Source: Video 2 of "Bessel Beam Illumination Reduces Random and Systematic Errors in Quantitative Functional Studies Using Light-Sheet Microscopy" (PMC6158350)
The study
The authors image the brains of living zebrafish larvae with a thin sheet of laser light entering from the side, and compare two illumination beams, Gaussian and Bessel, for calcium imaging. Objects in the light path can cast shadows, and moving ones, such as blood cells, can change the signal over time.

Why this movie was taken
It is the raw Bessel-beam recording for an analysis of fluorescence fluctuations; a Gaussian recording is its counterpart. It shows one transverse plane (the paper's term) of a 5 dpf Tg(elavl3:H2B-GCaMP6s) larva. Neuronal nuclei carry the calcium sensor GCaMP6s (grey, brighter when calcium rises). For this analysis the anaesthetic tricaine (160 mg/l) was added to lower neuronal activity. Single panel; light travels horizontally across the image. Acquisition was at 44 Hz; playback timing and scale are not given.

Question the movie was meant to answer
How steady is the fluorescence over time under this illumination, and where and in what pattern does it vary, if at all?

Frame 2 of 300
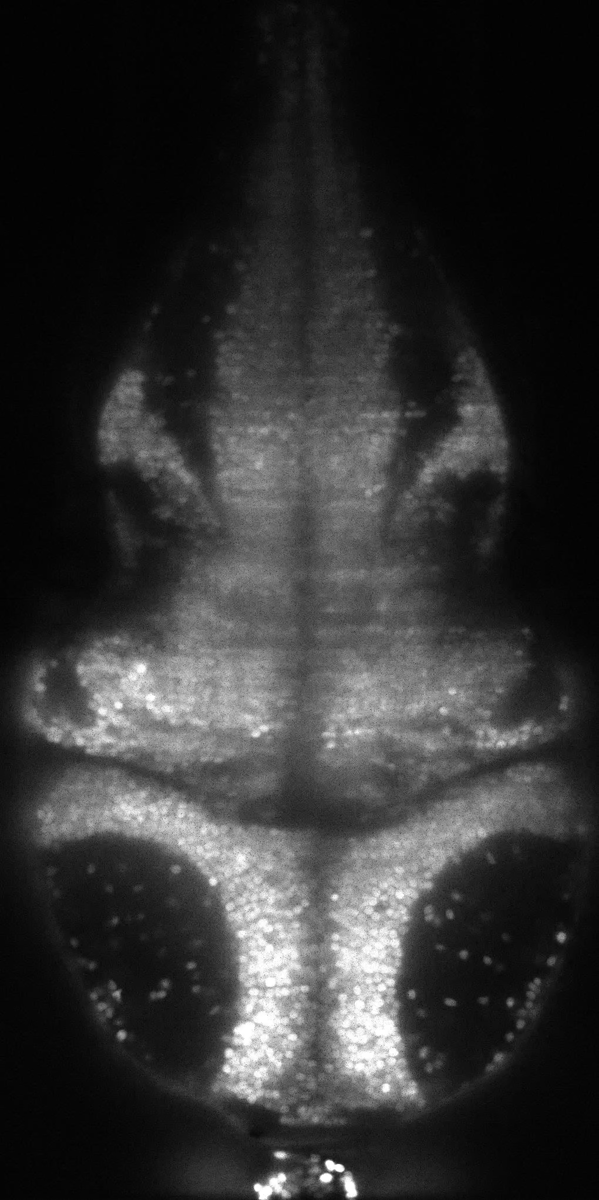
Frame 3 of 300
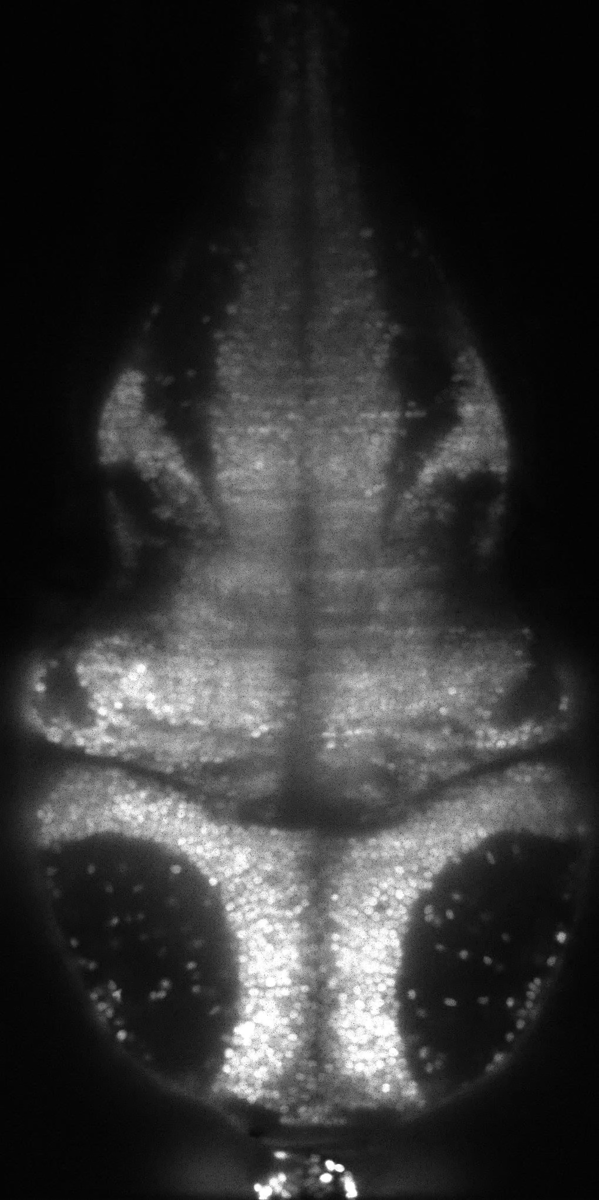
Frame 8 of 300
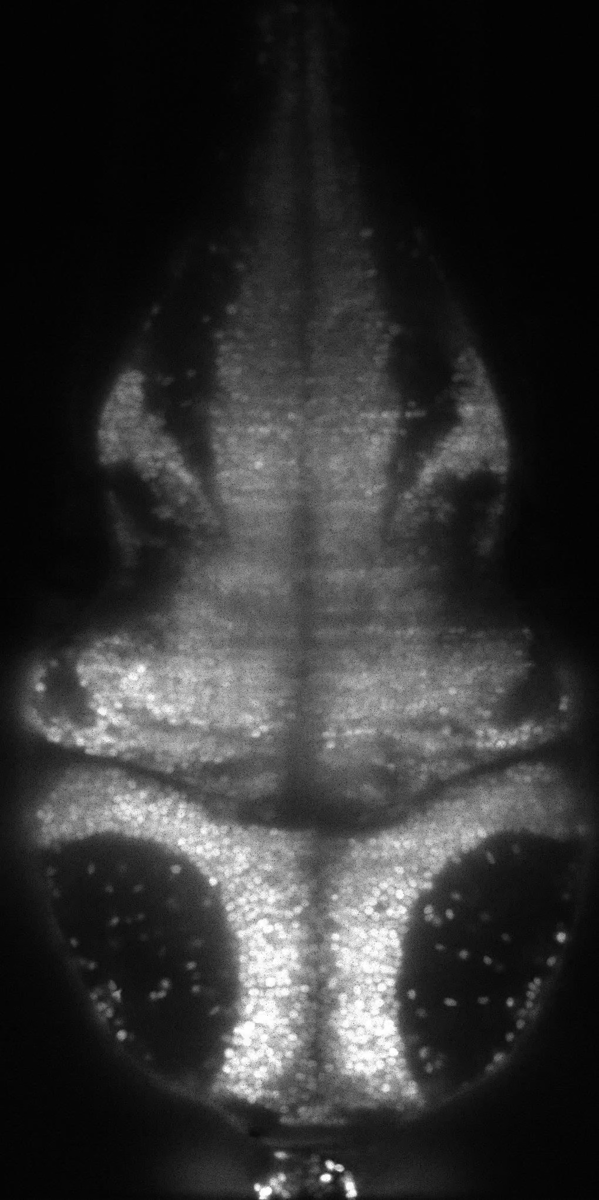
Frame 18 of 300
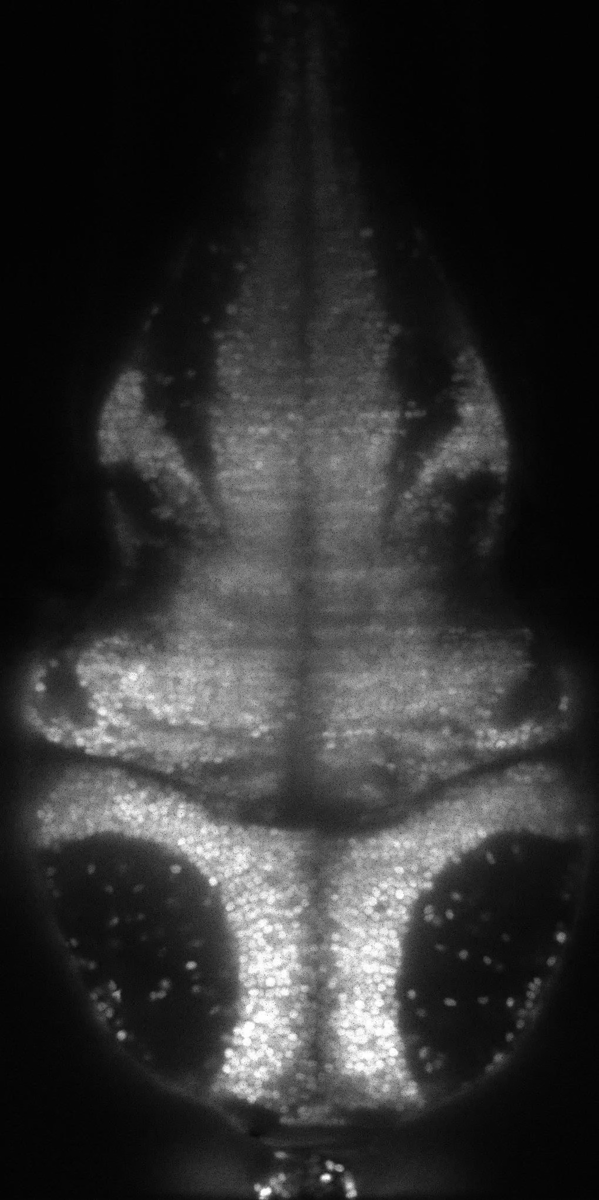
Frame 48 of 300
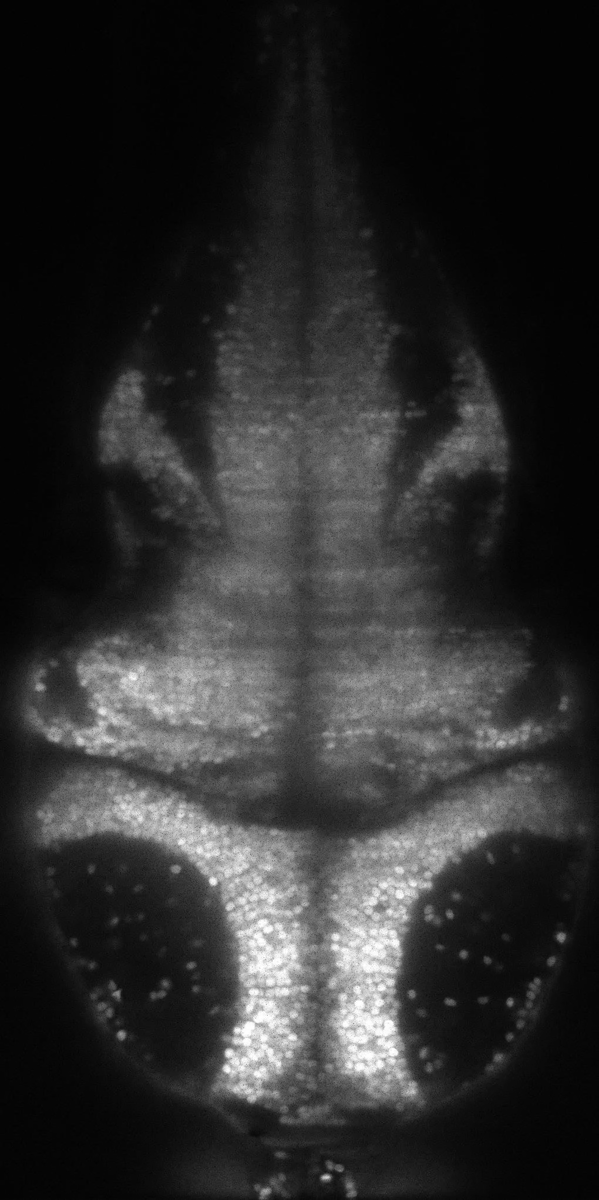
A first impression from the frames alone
The raised tectal signal lasts longer than passive decay of the nuclear sensor should allow. By the notes' measurements, the tectum gains about 40% between frames 1 and 2. It then follows the cerebellum and hindbrain within a few per cent to the end, and the contact sheets show the same tectal pattern at frame 300 as at frame 60. Note 20 says loaded neurons would hardly have time to empty in 7 s. With the 3.5-4 s decay cited in the notes, taken as an exponential time constant, only about a sixth of a calcium increment would remain after about 6.8 s. The tectum should then have fallen about a quarter relative to the other regions, and it did not. So either calcium entry continues under tricaine (tonic visual drive from the laser, or repeated firing), or the frame 1-2 difference is not a calcium transient, or the frame interval is shorter than stated. This corrects an earlier reading and changes the biology from one burst to a sustained state.

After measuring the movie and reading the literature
Tectal brightness plateau follows one odd frame
In one anaesthetised zebrafish larva, 118 of 121 brightened visual-midbrain nuclei kept at least half of a brightness step seen between the first and second movie frames, but the step itself was not recorded in time and did not recur in the one comparable movie, so lasting light-driven activity is unproven.

The tests needed to prove sustained visual drive (light-off decay, an eyeless larva, a calcium-insensitive marker, a resolved onset) cannot be run on these movies, and the only comparable recording went against it: in the Gaussian movie 0 of 159 tectal and neuropil-zone nuclei gained more than 10% at frame 2, and the tectum began high.

The first reader's observation nevertheless holds. With clipped pixels removed, the left tectum/hindbrain ratio goes from 1.47 to 1.88 between frames 1 and 2 and is 1.89 at the end; the right side does the same. Of 121 tectal and neuropil-zone nuclei that gained more than 10%, 3 lost over half the gain and 11 over a quarter. Decay would have been visible: a pineal-like cluster and some cerebellar nuclei fade with time constants of about 20 and 12 frames.

Two counts weaken the tectal story. Forty-eight of 156 cerebellar nuclei also gained, and only 1 lost over half. In the Gaussian movie, a row-banded first-frame error made 52 of 191 hindbrain nuclei gain, and none lost half. A lasting step therefore does not by itself show sustained calcium.

Is the step cellular? Compared with neighbours lit by the same rows, 20 of 31 left tectal and 23 of 31 neuropil-zone nuclei changed by unusual amounts, but only 6 of 36 right tectal nuclei; Gaussian values were 4 of 76 and 3 of 28. So part of the step is cell-specific, probably calcium (inference), and part may be optical.

The step is complete in one nominal 23 ms interval, too fast for a nuclear sensor; a related study models a 1.5 s rise. I favour frame 1 as a lone sample of another state, with the rise unrecorded. Cells that fade continuously through the step offer no support for a long pause, and my checks of the frame interval were inconclusive.

Thus 'not a passively decaying burst' is supported, provided the cited decay applies to these cells; 'sustained visual drive' is not shown. The paper's passages, Figs 2-5 and Figs S2-S4 do not report the step, and its standard-deviation movie seems to start later (modest alignment). The nearest paper, PMC11458748, already found tectal activity not significantly reduced by tricaine in this line and discarded the start of laser exposure; PMC3620503 already calls the sheet a visual stimulus. What remains is a caution from one larva: discard frame 1, and do not assume tricaine silences the tectum.

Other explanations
1. Tonic visual drive by the blue sheet under tricaine (about 17%; can coexist with the explanation above). For: visual area, cell-specific part, no decay; tectum not significantly reduced by 168 mg/l tricaine at 4 dpf. Against: 0 of 1 repeat, tectum high in Gaussian frame 1, persistence also in cerebellar gainers, rise not resolved. Needed tests that cannot be run here: light-off decay, eyeless larva, calcium-insensitive nuclear marker, resolved onset.
2. Optical first-frame error as the whole cause (about 18%). For: Gaussian first frame has a banded step that persists equally (0 of 52 lost half); 30 of 36 right tectal nuclei behave like row neighbours. Against: 23 of 31 neuropil-zone and 20 of 31 left tectal nuclei differ from row neighbours, against 3 of 28 and 0 of 23 in the Gaussian movie. It probably explains the general 10-15% step.
3. One burst decaying passively (<5%). Against: 3 of 121 lost over half, at the stated or any longer frame interval, if the 3.5-4 s decay applies. That decay was not measured in these tectal cells.
4. Frame interval longer than stated: not resolved; flicker and two-frame shadow correlation do not decide. It would strengthen the case against passive decay and soften the step.
5. Clipping: rejected.

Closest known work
Nearest: PMC11458748 (opened by keyword). Same line, 4 dpf, 168 mg/l tricaine; tectal and cerebellar activity not significantly reduced; 488 nm laser startled larvae, so the first 5 min were discarded. Left as new: only the frame-scale step and roughly 7 s non-decaying plateau in one larva, with cause unknown.
PMC3620503 (opened): 488 nm sheet acknowledged as visual stimulation, assumed constant with habituation; no tricaine or onset trace in passages read.
PMC8996001 (opened): fewer but normally tuned pretectal visual neurons under tricaine; moving stimuli, two-photon.
PMC7694941 (opened): brief coloured stimuli, light-suppressed pineal neurons, GCaMP6s kinetics; no steady sheet.
PMC5670518 (abstract opening only): habenula and thalamus responses to ambient light changes.

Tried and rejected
Clipping: rejected. Drift or focus shift in plane: <=0.05 px; axial shift not tested. Purely row-wise gain: rejected for left tectum and neuropil-zone nuclei, not for most right tectal nuclei. My earlier whole-region heterogeneity test was too weak, since row bands gave Gaussian hindbrain a similar spread (0.091). Flicker as a clock: inconclusive. Unrecorded interval from fading cells: inconclusive. First STD alignment failed, repeated.

